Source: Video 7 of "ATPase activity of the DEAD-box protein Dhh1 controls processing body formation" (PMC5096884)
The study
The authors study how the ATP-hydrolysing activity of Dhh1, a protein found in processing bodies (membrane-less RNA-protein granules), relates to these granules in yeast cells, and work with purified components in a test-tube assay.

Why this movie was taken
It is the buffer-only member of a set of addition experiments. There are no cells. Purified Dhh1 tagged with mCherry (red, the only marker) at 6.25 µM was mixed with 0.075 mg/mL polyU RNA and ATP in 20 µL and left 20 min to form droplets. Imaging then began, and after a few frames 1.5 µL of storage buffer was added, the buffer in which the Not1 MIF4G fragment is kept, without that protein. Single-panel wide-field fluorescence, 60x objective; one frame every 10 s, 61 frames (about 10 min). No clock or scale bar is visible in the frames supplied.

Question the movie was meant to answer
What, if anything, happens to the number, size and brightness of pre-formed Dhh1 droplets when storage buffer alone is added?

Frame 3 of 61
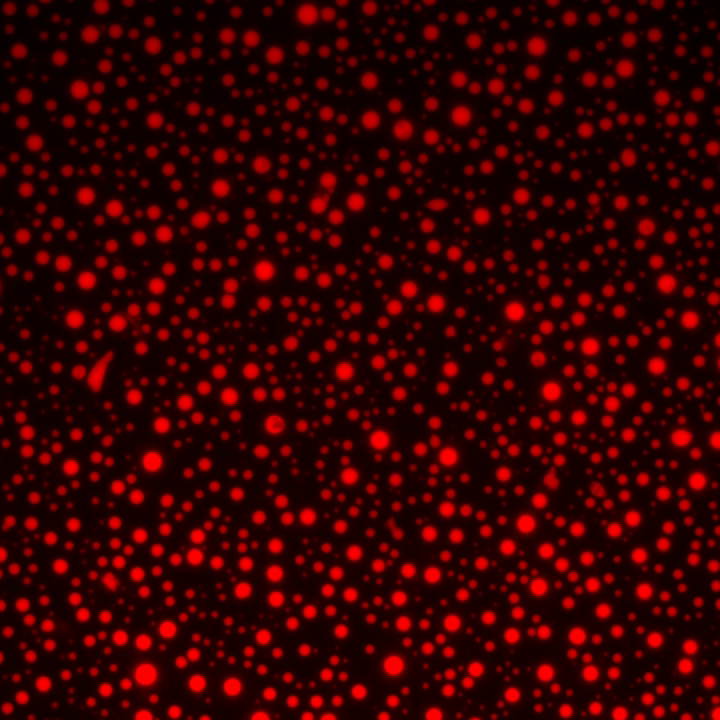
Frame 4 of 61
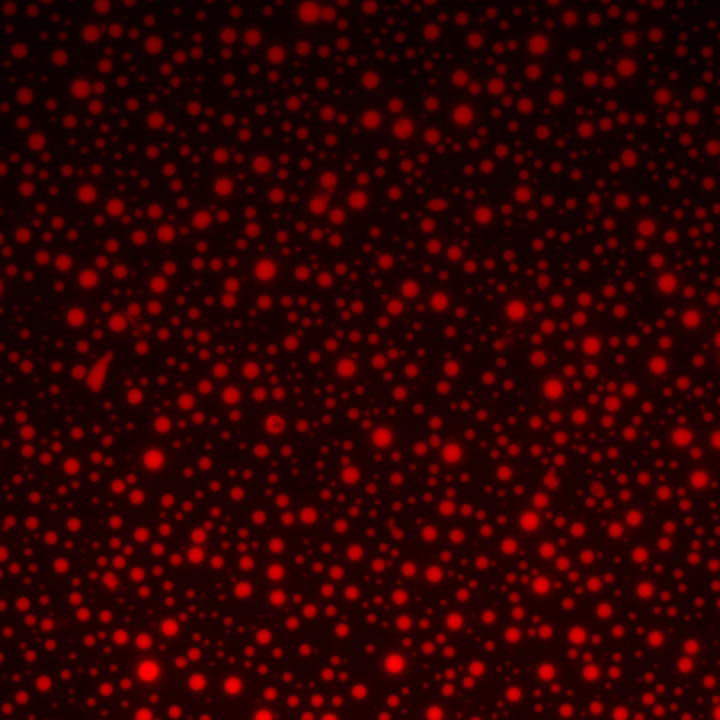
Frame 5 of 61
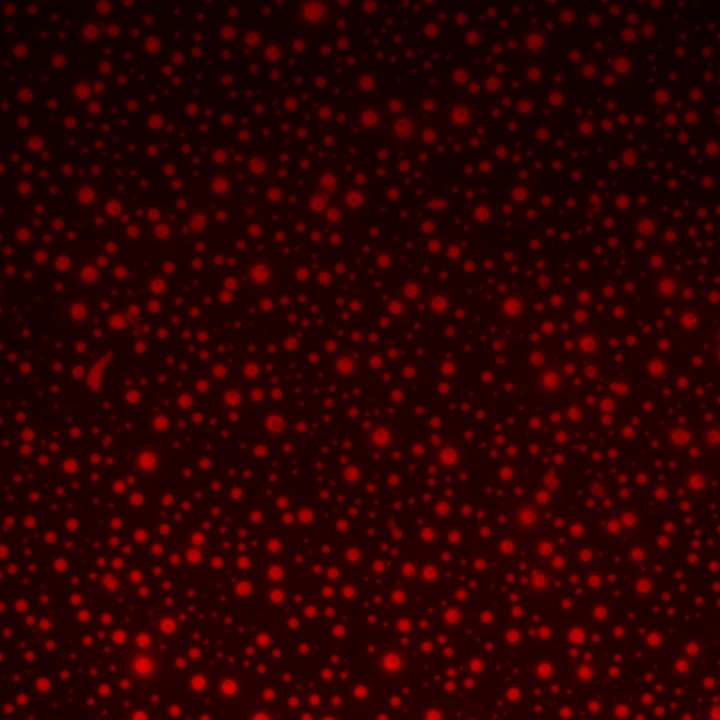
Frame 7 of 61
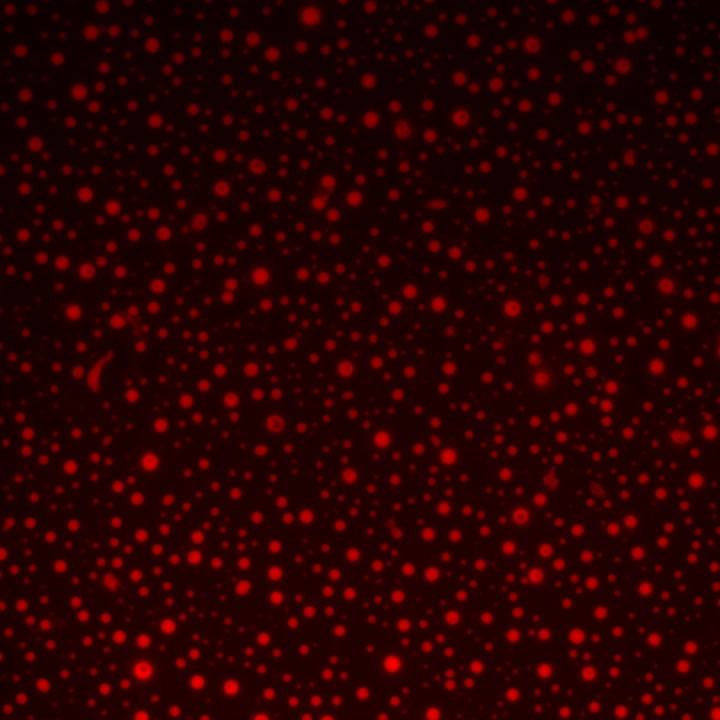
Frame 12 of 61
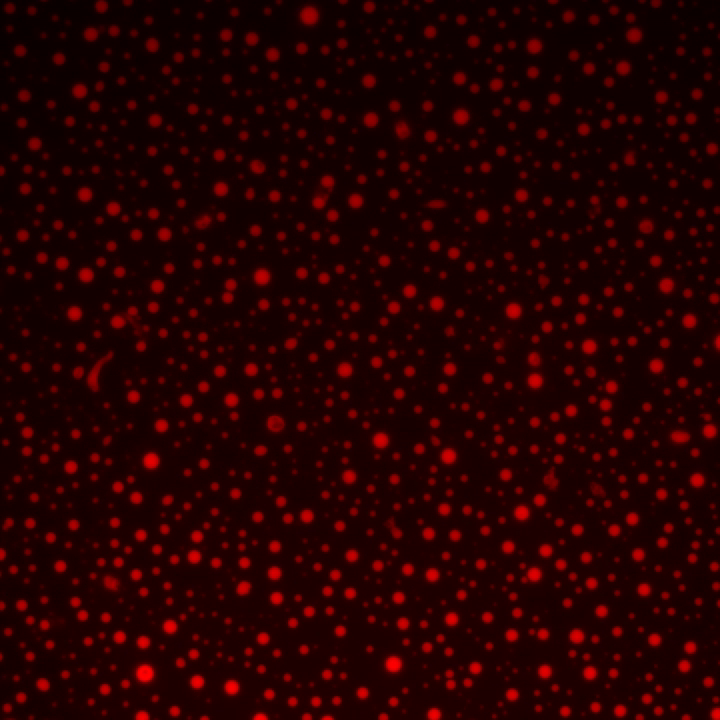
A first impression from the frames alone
Short-lived dark interiors appear only in larger droplets during shrinkage and then clear. Seen: several larger droplets show a dark central or off-centre spot from frame 5. Some lose it while others gain one by frame 7. One of the largest still has it at frame 9 and is uniform at frame 11. Small droplets stay uniform. Inference: after a sudden salt change, solvent may demix inside a droplet faster than it can diffuse out, making transient vacuoles with a size threshold. The size dependence and the late clearing in large droplets fit a diffusion-limited process. Vacuoles after sudden composition changes are known in other protein-RNA condensates. Here they would appear with nothing added but buffer. Defocus or lifting of droplets is the main rival, because some of the affected droplets also have haloes and were moving.

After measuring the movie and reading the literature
Larger protein-RNA droplets briefly hollow after buffer addition
After plain storage buffer was added to test-tube droplets of the yeast protein Dhh1 and RNA, 55 of 132 larger droplets showed a dark pocket that filled in again within about 90 seconds, while none of 880 smaller droplets visibly did; what makes the pocket is untested.

The cause is untested here: there is one label, wide-field, no depth. One test came out against simple demixing: at frame 5 the dark pit lies behind the moving droplet (mean cosine -0.63, n=22).

What is seen is firm. Dhh1 and polyU form liquid droplets that stand in for processing bodies. When plain storage buffer is added they shrink by about a fifth in radius and dim, and some look hollow for a short time. Of droplets tracked throughout, 55 of 132 with starting radius 7 px or more showed a pit, against 0 of 880 smaller ones. So most larger droplets did not, and 28 of 56 pitted ones scored in one frame only. Before addition hits were rare (1 of 24 and 1 of 48 of the largest, frames 2 and 4); after frame 13 there were none in the frames sampled. In followed examples the core brightened by about half while the rim stayed steady. Pits in droplets under 4-5 px could be missed.

Defocus is unlikely: simple blur gives no pits, or pits in smaller droplets first, and edges are about equally sharp, though slightly softer in pitted droplets at frame 5. Video 6, RNase A in the same buffer, repeats the effect (55 of 774 tracks), with a weaker link to size. Video 8 dissolves too fast. Video 5, without addition, gives 8 shallow hits in 1245, none resembling these.

Two explanations remain. Dilute solution may separate inside droplets too large to adjust quickly: pits occur in 4 of 16 large droplets that hardly moved and in 0 of 48 small ones that moved far, and lifetime follows size after allowing for movement. Or liquid is engulfed or trapped under droplets pushed along the glass: pits trail the motion, often start as edge notches, and lifetime also follows path in Video 6. Lifetime does not rise above 9 px. I put demixing at 47% and engulfment at 35%. The buffer has 200 mM salt and 10% glycerol, but mixed salt changes little, so a local brief step is assumed.

The paper says only that buffer does not dissolve droplets; Fig. 6C and Fig. 6 supplement 1 show no pits. Erkamp and colleagues already describe size-dependent trapped dilute droplets after sudden composition change. Not found in the Dhh1 papers searched. What is new is the case: Dhh1 droplets in a buffer control taken as inert.

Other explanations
1. Liquid engulfed, or a film trapped below droplets pushed along the glass, about 35%. For: mean cosine between pit direction and last displacement -0.63 (-0.77 to -0.50, n=22) at frame 5; -0.19 (-0.39 to 0.01) at frame 6; Video 6 frames 7 and 8 -0.51 and -0.29. A notch can shift the measured centroid away from itself and so inflate this slightly; fresh buffer arriving upstream would give the same sign. Against: 4 of 16 nearly still large droplets had pits, 0 of 48 moving small ones did. That small group cannot exclude it, and in Video 6 the path effect is unclear (0.22, -0.12 to 0.59) with a weaker radius effect (0.66).
2. Defocus or lifting, about 8%. For: haloes on moving droplets, frames 5-6. Against: disk blur gives no pits; ring blur gives them in smaller droplets first; edge sharpness similar in pitted and unpitted (0.226 v 0.218, frame 6), though slightly lower in pitted at frame 5 (0.211 v 0.218). The blur is a simple stand-in, not a true optical model.
3. Clipping, compression or detector artefact, about 4%. Against: smooth multi-frame pits in unclipped droplets. For: 28 of 56 score once only, 8 of 1245 shallow hits in Video 5.
4. Dhh1-poor core without a phase boundary, e.g. RNA-rich, about 6%: RNA unlabelled.
5. Fusion trapping solvent: not favoured; tracked droplets kept identity and Video 5 fusions give no such pits.

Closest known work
Nearest opened: PMC9908939 (Erkamp 2023; passages read). Poly-rA/PEG condensates on cooling, and G3BP1 condensates on added RNA, trap dilute droplets above a critical size when composition changes faster than diffusion allows, and lose them with time. Same: size threshold, sudden trigger, clearing. Left as new: Dhh1-polyU droplets, a buffer-only control, micrometre droplets, clearing in tens of seconds; the shared mechanism is not shown here.
PMC10275875 (DNA droplets; passages read): enzyme cleavage gives shrinking droplets with growing, popping vacuoles. Differs: enzymatic, repeated.
PMC6366900 (Pat1-Dhh1; passages searched): no droplet vacuoles found.
PMC9156751 (Dhh1 material properties; passages searched): droplet-to-droplet differences, no vacuoles found.
PMC8894376 (hollow prion/synuclein condensates with RNA): abstract only, a check.
Banerjee 2017: seen only as a citation in a check, not opened.

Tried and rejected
Whole-image hole count: picks up gaps between touching droplets (63 in Video 6 frame 1). A check printed nothing; redone as a check. Gain 2 view saturated and hid the pits. Simple defocus and synthetic pits. Movement as sole cause: not sufficient in small droplets, but it remains a contributor. Fixed lens direction: pit directions partly shared in the main movie (resultant 0.32-0.48), mostly less in Video 6 (0.05-0.36), so lens tilt is unlikely but not ruled out by this alone. Depth versus starting size: rises in the main movie (0.35, p=0.007), not in Video 6 (0.14, p=0.31). Two tracking runs give 55 and 56 pitted droplets because they end at different frames and use different link limits.

